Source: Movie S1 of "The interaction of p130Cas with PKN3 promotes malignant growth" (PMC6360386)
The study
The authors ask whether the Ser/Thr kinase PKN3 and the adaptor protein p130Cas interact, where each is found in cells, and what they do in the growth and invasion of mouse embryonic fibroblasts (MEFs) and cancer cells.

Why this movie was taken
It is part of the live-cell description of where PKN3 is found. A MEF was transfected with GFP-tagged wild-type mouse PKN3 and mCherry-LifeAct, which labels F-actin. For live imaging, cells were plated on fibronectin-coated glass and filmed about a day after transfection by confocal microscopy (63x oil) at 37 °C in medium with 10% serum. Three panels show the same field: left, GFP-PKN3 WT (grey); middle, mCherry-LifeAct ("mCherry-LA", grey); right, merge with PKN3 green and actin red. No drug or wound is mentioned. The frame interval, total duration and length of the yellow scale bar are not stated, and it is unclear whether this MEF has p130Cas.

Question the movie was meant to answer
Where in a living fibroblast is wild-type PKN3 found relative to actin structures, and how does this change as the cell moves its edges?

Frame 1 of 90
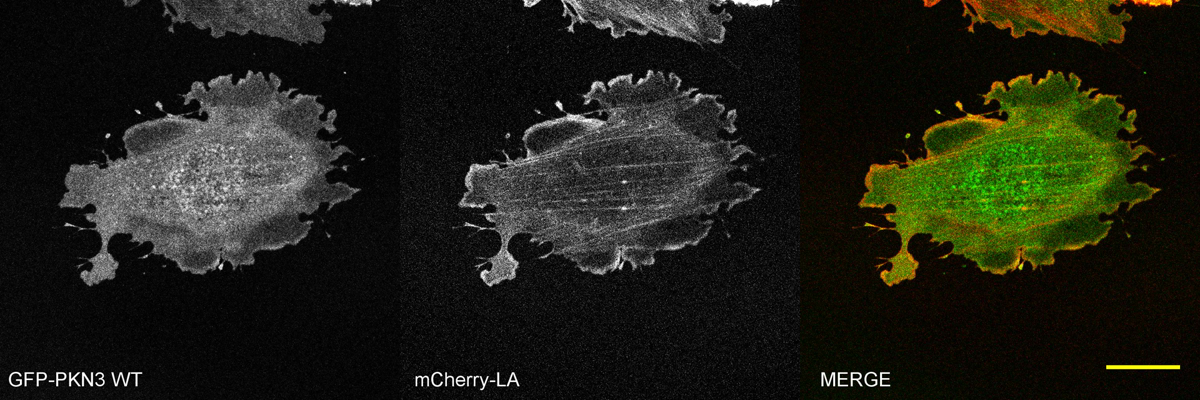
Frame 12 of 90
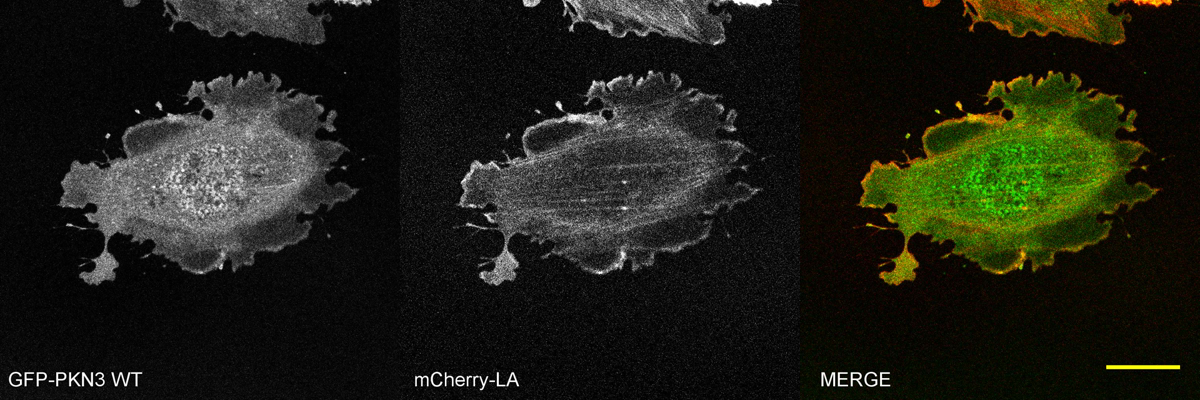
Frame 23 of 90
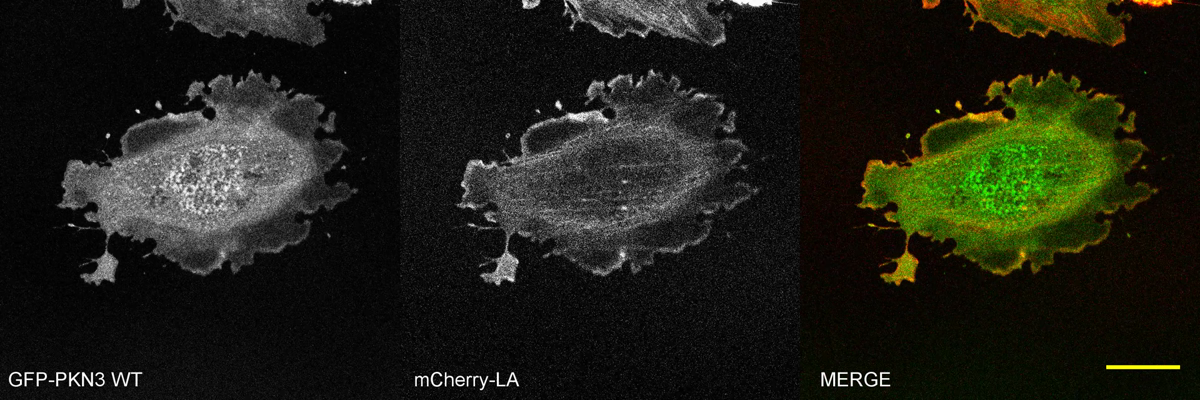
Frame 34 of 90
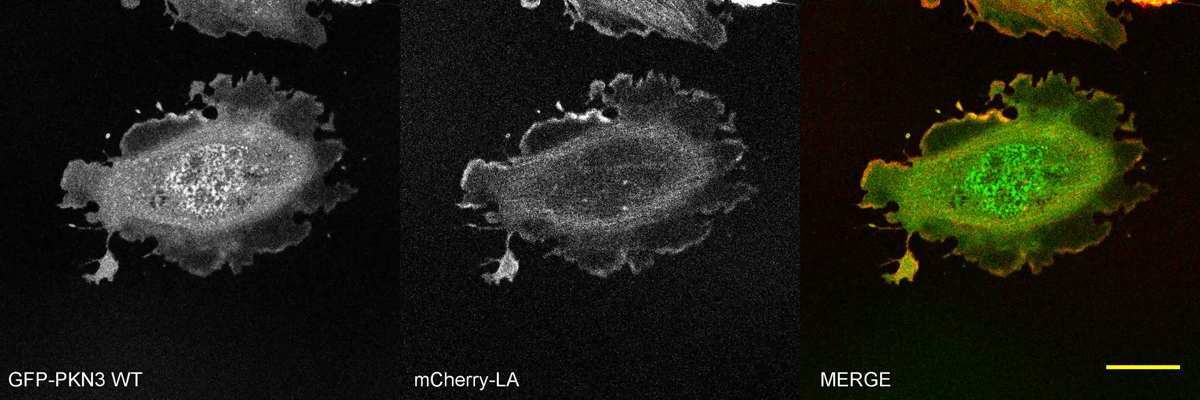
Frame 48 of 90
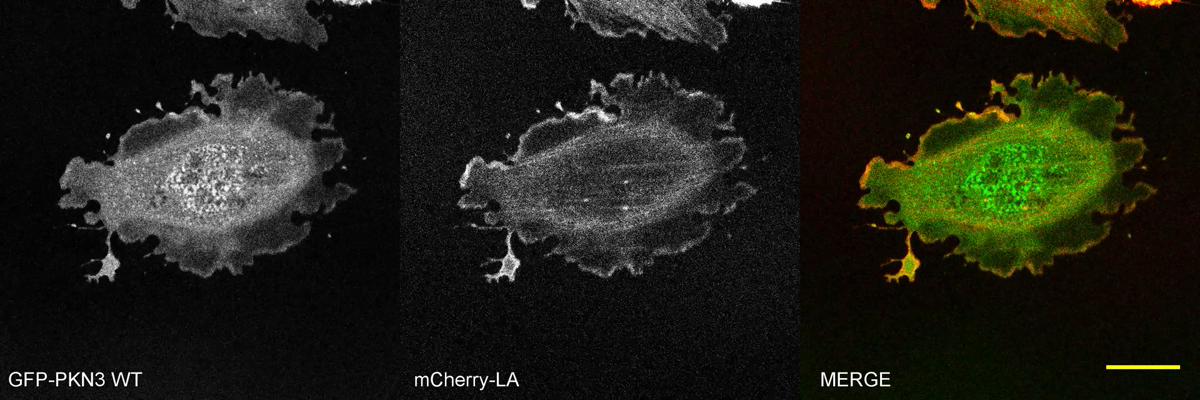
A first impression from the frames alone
Two lobes of the same cell join along a PKN3- and actin-rich seam that then vanishes, suggesting self-contact sealing. Seen: the slit closes by frames 10-12, the facing rims become one bright seam, the seam shrinks to a spot by frame 23, and both signals are largely gone by frame 34 with continuous thin lobe behind. Established: some spreading cells remove self-contacts by membrane fusion, while contacts between different cells are kept as junctions. Inference: the two lobes may have fused, with PKN3 marking the short-lived contact. Overlap followed by sliding apart is the alternative, since doubled membrane would also brighten and dim both signals. PKN3 at a self-contact is not covered by the edge or stress-fibre description in the background.

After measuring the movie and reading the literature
Two lobes of one cell touch and merge
In one fibroblast, two thin lobes closed the slit between them and briefly formed a bright line of actin and the kinase PKN3; the actin is what two edges drawn together would give, a faint thicker band stays behind, and the movie cannot show whether the membranes fused.

Fusion itself could not be tested: the file has no membrane dye, no z-stack and no cytosolic-GFP control for thickness. The closest figure, Fig. S1, would not open. What follows concerns one closure in one cell.

A spreading fibroblast often pushes out several thin lobes side by side, and sometimes two of them meet. Here a slit about two pixels wide, lined by actin on both sides, narrows to a pinhole and disappears, leaving one bright line in LifeAct and GFP-PKN3. Only 25 real acquisitions exist, so the reader's frame 10-12 is one time step.

For actin the line needs nothing special. LifeAct integrated across the slit is 1217 before closure, 1188 at the peak and 1073 soon after: two edges drawn together. PKN3 is less simple. Its ratio to actin on the seam, 0.61-0.73 at frames 12-26, is what free edges round the cell show, 0.65-0.68. But the slit rims began low in PKN3, and integrated GFP rose 1.7-fold while actin stayed flat. Late PKN3 arrival or local thickening could both do that. Another baseline puts the seam ratio slightly below the edge (0.81). So PKN3 reaches an ordinary edge level; recruitment to the contact is neither shown nor excluded.

The seam then fades. Free edges dim about 1.4-1.5-fold between frames 16 and 41, probably with focus or cell height, whereas seam actin drops about sixfold and does not return when the edges recover. The loss of edge actin is therefore real.

Does it mean fusion? The reader saw continuous thin lobe behind. Averaged acquisitions show a broad ridge instead, about 2.0 times the flanking lobes in PKN3 and 2.3 times in actin at frames 48-69, and still 1.7 and 2.4 times later. Overlap, a fold or a tongue of thicker cytoplasm, partly present from the start, would look like this. The outer notch never closes. I put real fusion at about one in four.

Of two self-contacts in this cell, one vanished; the other, on the upper flank from about frame 51-55, stays bright to the end. Movies S2 and S3 held no comparable event.

The source paper shows PKN3 at free edges and, on a word search, does not mention self-contact. The nearest opened precedent is an endothelial cell sealing its own hole with lamellipodial machinery. What remains new is one recorded case with PKN3. A membrane dye in z-stacks with free GFP would decide between fusion, overlap and recruitment.

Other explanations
1) True self-fusion. For: pinhole closes, actin seam is lost for good, no dark gap returns by f87. Against: a ridge of about twice the lobe level remains; continuity untested; 1 of 2 contacts persists. About 25% overall. 
2) Overlap, lasting apposition or a fold. For: residual ridge 1.7-2.4 times the lobes and wider (9-11 px) than the seam (6 px). Against: a tongue of thicker cytoplasm, partly present at f1, would look the same; LifeAct about 7 times the lobe level at f16-23 exceeds sheet doubling, so edge actin must contribute. About 50%, including the tongue. 
3) PKN3 recruited to, or kept at, the closing contact. For: integrated GFP rises 1.7-fold while LifeAct is flat, and actin leaves first in the raw ratio. Against: the peak ratio only reaches the ordinary edge value; the sign reverses with baseline subtraction; no cytosolic-GFP control for thickness. About 15%. 
4) Focus change or bleaching only. For: edges dim 1.4-1.5-fold from f16 to f41. Against: edges recover, the seam does not; whole-cell signal is nearly constant (GFP 97 to 95, LifeAct 51 to 50). About 5%. 
The remaining 5% is unassigned.

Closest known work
Nearest opened: PMC8185649 (passages), where one endothelial cell seals its own transcellular hole by Arp2/3-dependent closure with the WAVE complex at the rim. Same: a cell closing its own gap with lamellipodial machinery. Differs: tunnel geometry, cell type, no PKN3. 
PMC6360386 (opened, source): PKN3 at lamellipodial edges; no self-contact. 
PMC5490010 (abstract only): actomyosin cable round such tunnels. 
PMC5550915 (passages): transient actin zipper at osteoclast fusion contacts; between cells and podosome-related. 
PMC7594087 (passages): PKN3 and ARHGAP18; no self-contact. 
From memory, not found in the searches and untested: Sumida and Yamada on self-contact elimination by membrane fusion, likely the nearest precedent. 
Left as new: only the record of GFP-PKN3 at one closing self-contact in one MEF.

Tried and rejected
Automatic search for closing gaps: mostly mask noise in dim lobes or ordinary protrusion. Of three sites checked by eye in Movie S1, one was a true second self-contact. Its GFP/LifeAct is like the nearby edge (0.73 in one late frame against 0.70 at f73). Movies S2 and S3 gave no usable event. 
My first claim that the seam is 'about two edges' in both colours was narrowed: against the whole contour it is about 3 median edges, and integrated GFP is not conserved. My first claim that half the dimming is field-wide was replaced by 1.4-1.5-fold at edges against about 6-fold at the seam. With late-baseline subtraction, seam/edge at f16-f26 is 1.1-1.4 (GFP) and 1.3-1.8 (LifeAct), so all such factors are approximate. GFP/LifeAct above 1 after f37 mainly reflects the ridge and was not taken as retention. Intensities are 8-bit display values of unknown scaling.

